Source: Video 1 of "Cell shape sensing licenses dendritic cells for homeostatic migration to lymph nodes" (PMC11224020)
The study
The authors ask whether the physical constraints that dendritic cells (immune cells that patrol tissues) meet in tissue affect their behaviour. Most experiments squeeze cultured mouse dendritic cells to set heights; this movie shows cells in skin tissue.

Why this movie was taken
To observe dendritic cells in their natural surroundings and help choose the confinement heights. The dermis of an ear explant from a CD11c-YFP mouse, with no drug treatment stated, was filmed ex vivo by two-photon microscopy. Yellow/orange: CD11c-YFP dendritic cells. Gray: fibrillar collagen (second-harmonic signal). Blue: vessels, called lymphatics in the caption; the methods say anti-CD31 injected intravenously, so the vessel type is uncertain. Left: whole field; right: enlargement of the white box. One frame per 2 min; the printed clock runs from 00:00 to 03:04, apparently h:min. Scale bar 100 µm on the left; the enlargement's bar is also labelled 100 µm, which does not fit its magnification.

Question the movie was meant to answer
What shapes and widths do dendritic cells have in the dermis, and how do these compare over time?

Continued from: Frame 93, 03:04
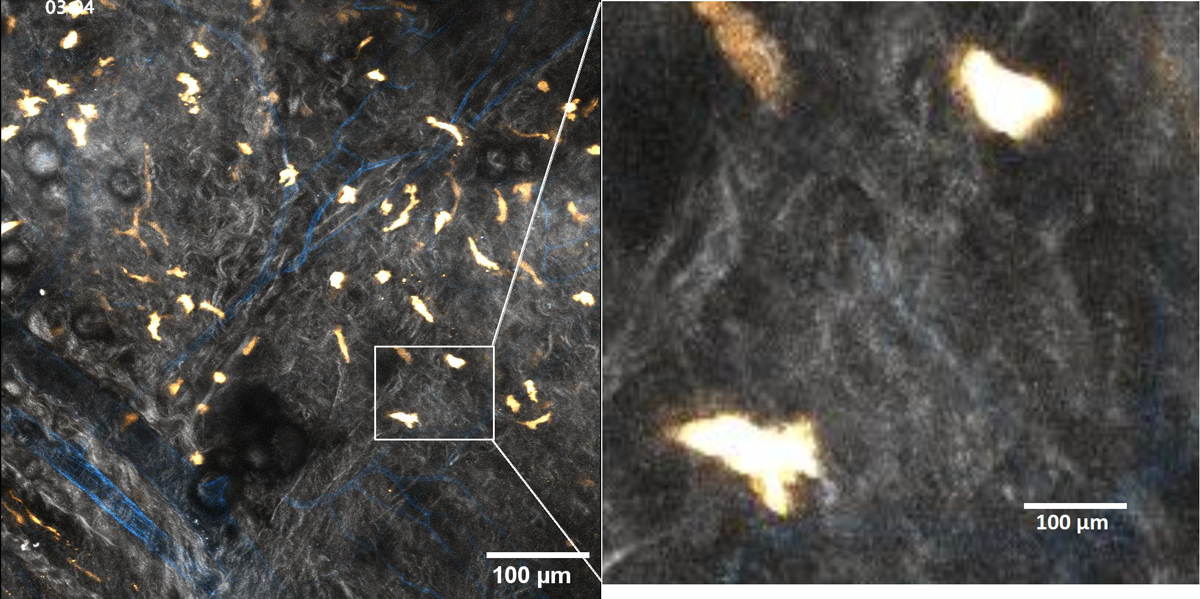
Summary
Dermal dendritic cells move by repeatedly choosing among competing protrusions, with the body and rear following the winner. Branched actin probably builds the fronts and actomyosin pulls up the rear, but neither is labelled. The boxed cell is compact at 00:00, extends a lobe by 00:24 and migrates as a spindle by 00:34. It stretches to about 45–48 µm along its curve over a tethered tail at 00:44, then drops an arm and frees the tail by 00:54. It probes nearly in place until 01:20, then takes short, mostly tailless steps to 02:00. To 01:58 it averages about 1.5 µm/min in 2-minute steps, below the 3.7 µm/min reported for dermal dendritic cells in living mouse ear (PMC2583051), while faster cells here match that for a few minutes. It slides past a second cell from 02:04 to 02:12. The pair meets again from 02:30 and separates by 02:38–02:40, although overlap leaves identities less certain. A nearby cell, probably the earlier neighbour back in focus, runs into the box from about 02:40 and leads with a forked front at 03:04. Cells pause and move individually, and brisk migration persists to the end, whereas at least one long, thin cell stays in place for three hours.

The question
The movie answers this partly. Dendritic cells are blunt, spindle-shaped, lobed, forked or long and thin, and one cell cycles through several shapes. The enlargement is stretched about 25% more vertically than horizontally, so widths must be read with each axis scaled separately. Done so, compact bodies measure mostly about 10–13 µm across (00:00, 01:20, 01:54) and elongated ones about 8–10 µm (00:34, 00:44, 02:38). Arms, lobes and necks are mostly 4–7 µm, a finger about 4 µm (02:52) and a tail about 2 µm (00:44). Body width of the boxed cell falls as it elongates, fluctuates within minutes and shows no clear lasting trend. These are rough estimates from few cells: saturation can broaden them, the tissue drifts by over 10 µm and the focal plane shifts (notably around 02:22–02:26), and height, nucleus and gap size are unseen. They show that cells can be narrow, but not how strongly tissue squeezes them.

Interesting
1. Motile, compact cells coexist with dim, branched cells that hardly move; one branched cell seems to persist from 01:20 to 03:04. These may be CD11c-positive macrophages, which were far dimmer in this reporter mouse (PMC2583051), or resident dendritic cells. I am fairly sure of the behavioural difference, unsure of identity. Staining for CD64, MHC II and CCR7 after imaging would test it.

2. The rear follows in two ways: a tail stays tethered until about 00:50–00:52, while later steps leave none. Local adhesion, snagging in the matrix or contractility may differ; cultured dendritic cells that cannot retract properly both entangle and fail to release adhesions (PMC7265309). Confidence is moderate, because the tail could have left the plane. Blocking integrins or myosin II, with volumetric imaging and an F-actin reporter, would test this.

3. YFP-positive cells repeatedly meet and part (02:04–02:22, 02:30–02:40, 02:48–02:50). They may attract each other or share a collagen path. The encounters are clear in projection, but true contact is uncertain. Two-colour cells imaged in three dimensions, compared with randomised tracks and mapped collagen gaps, would separate these explanations.

